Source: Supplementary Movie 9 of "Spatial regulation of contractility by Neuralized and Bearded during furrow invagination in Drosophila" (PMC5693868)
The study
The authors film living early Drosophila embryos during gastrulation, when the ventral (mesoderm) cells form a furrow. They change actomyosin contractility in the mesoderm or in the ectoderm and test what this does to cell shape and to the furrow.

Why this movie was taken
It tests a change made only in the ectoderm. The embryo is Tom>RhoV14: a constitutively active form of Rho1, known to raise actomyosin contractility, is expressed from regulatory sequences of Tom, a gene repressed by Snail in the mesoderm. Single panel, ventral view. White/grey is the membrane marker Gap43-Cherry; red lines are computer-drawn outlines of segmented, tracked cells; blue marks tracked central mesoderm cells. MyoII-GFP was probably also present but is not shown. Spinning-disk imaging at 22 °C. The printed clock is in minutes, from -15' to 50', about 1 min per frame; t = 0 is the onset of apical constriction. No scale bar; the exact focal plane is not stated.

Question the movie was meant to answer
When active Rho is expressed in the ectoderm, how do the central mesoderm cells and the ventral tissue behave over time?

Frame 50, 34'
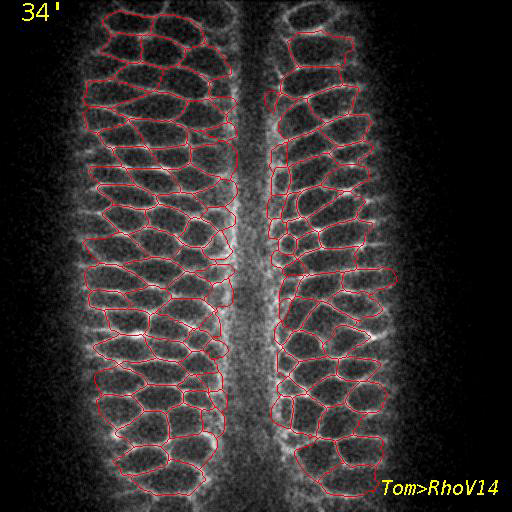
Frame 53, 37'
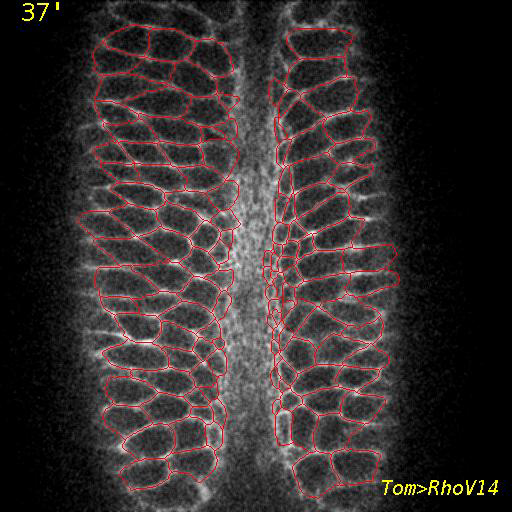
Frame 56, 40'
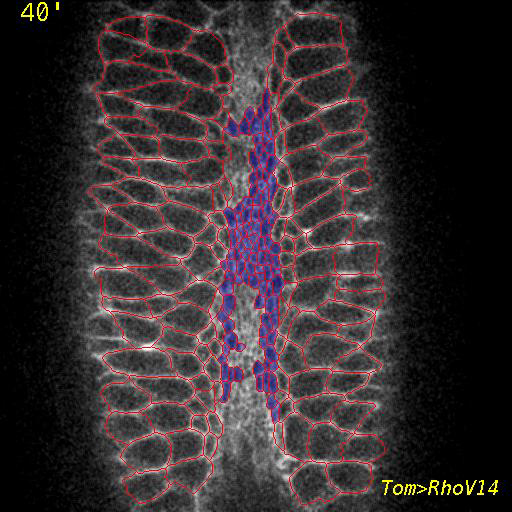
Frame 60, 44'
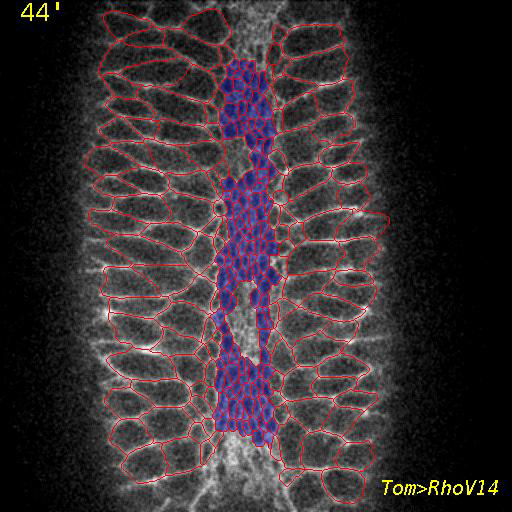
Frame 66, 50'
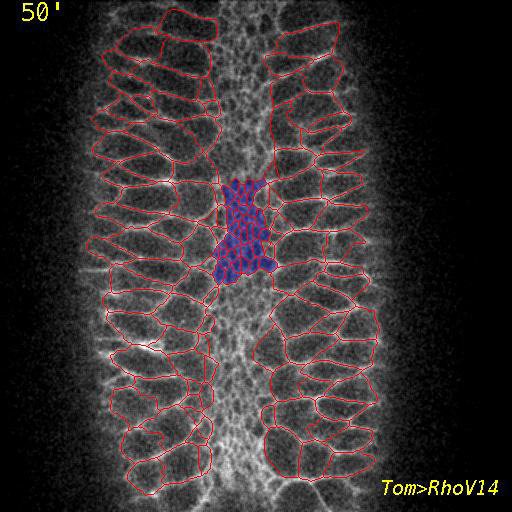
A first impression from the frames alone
The mesoderm unfolds while its apices stay constricted. Frames: the floor returns as tightly packed small apices (about 38'-40') that stay far smaller than flank cells to 50', in a band of about the earlier constricted width. Established: apical constriction drives furrowing, and loss of apical myosin or mitotic entry can let constricted cells re-expand. Inference: apical relaxation did not precede eversion, so small apices are not enough to hold a fold. The lost element may be lateral or basal shape (shortening, basal widening) or inward push from the ectoderm, neither of which is visible here.

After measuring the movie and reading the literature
Furrow unfolds although its cells stay pinched
When the tissue beside a fly embryo's gastrulation furrow is made more contractile, the furrow turns back out with its cells' outer faces still about one fifth of their original size, a result the authors already plot and put down to the neighbouring tissue refusing to stretch.

The key test of the reader's inference, following the apices inside the fold from 21' to 38', cannot be run on this movie: the central floor is out of plane or unresolved. Cell height and basal width cannot be measured at all.

What can be seen is clear. The central mesoderm cells shrink from about 520 px to 62-73 px by 17'-20', vanish, and return at 39' with a median of 95 px. In ten frames from 39' to 50', none of the 43 to 165 tracked cells per frame reaches half of its starting size. The mesh is in the raw image too. The cells are not quite unchanged: they are 1.3-1.5 times larger than at the last sighting, and the band is as wide as at 12'-14', not 16'-20'.

The result repeats in the Brd embryo of Movie 5, where 104 of 122 cells are below half at 25' and 175 of 192 at 35', and by eye in both unfolding embryos of Movie 8. No such band returns in wild type or in the Mbs-rescued Brd embryo.

Did relaxation come first? In Brd, the floor pieces visible during the 19'-24' tracking gap had medians of 126-175 px against 502 px before, with 2-5 of 22-35 at or above half. This speaks against it, in one embryo of another genotype. Two measurements go the other way: the myosin band dips while the fold is deep, and post-return myosin is below its peak. Depth may explain the first. In the main movie the same raw measurement was too blurred to help.

The best-supported cause is a stiffer, more contractile ectoderm. Myosin rises there before unfolding, lowering it rescues Brd embryos, and in the model it opens the fold while apical area stays low, with cell length rising again. That is inference for Tom>RhoV14. Lateral or basal loss as a first cause is untested.

The paper already has this. Fig. 6b and Supplementary Fig. 9c plot the small areas on return; 9f shows mesodermal myosin above wild type, read as tension building up. Supplementary Fig. 8a does the same for Brd. The nearest other paper opened, PMC6276876, shows constricted cells stalling without basal relaxation. Only an explicit sentence and cross-sections are left, so the score is low.

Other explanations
(1) Brief apical relaxation inside the fold, then re-constriction, about 8%. For: the blind window and the myosin dip; a raw, rough segmentation at 37' gave a median of 211 px with 7 of 14 pieces at or above half size, but out of focus. Against: in the Brd embryo, visible floor pieces in the tracking gap at 19'-24' had medians of 126-175 px against 502 px before constriction, with only 2-5 of 22-35 pieces at or above half size; membranes in view look small throughout. That is one embryo of the other genotype. (2) Loss of mesodermal lateral shortening or basal widening as the first cause, about 7%. For: shortening and basal relaxation are needed to finish folding (PMC6276876); cell length in the model rises again as the fold opens (Fig. 4i). Against: in that model it follows from a change in ectodermal force. Not visible in this movie. As a consequence it is plausible. (3) Less ectodermal push rather than more pull: not separable here; included in the ectodermal explanation. (4) Mitotic rounding, below 2%: no re-expansion by 50'; in Brd the paper places regression before mitosis. (5) Overlay or focal artefact, below 3%: the raw mesh and maximum-projected myosin in another embryo agree.

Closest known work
PMC5693868 (source; opened): the same observation in 3 Tom>RhoV14 and 3 Brd embryos, with the ectodermal explanation. Left as new after it: only the explicit sentence that constriction does not suffice, and the untested lateral or basal clause. PMC6276876 (opened at passages; the record returned contains the basal-myosin research article): cells already constricted fail to shorten and the fold stalls when basal myosin is kept high; same lesson, but arrest instead of unfolding. PMC8896829 (opened at passages): myosin removed optogenetically is needed early and dispensable late; ectodermal compression proposed; cites the source. PMC9081377 (opened at passages): cites the source and laser cauterisation for ectodermal resistance. Not opened, abstracts only: PMC3325263 (model with apical constriction plus apicobasal shortening) and PMC9187723 (whether apical force suffices).

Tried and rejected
Counting dark cell centres failed its control (124-129 px per cell at -6' against about 530 px). Thresholded blue regions merged large cells. Midline texture and bright-band width varied too much with focus. Watershed on the raw membrane image passed for large cells (518 and 502 px) but merges small ones (181-204 px against outlined medians near 95-110), so it overstates small cells; in the main movie between 21' and 38' it gave 135-223 px with 4-7 of 14-34 pieces at or above half size, too blurred to decide anything. Stronger smoothing made the merging worse. Movie 8 myosin between 22' and 38' in Tom>RhoV14 comes largely from the lip or wall seen edge-on and is not a floor measurement.

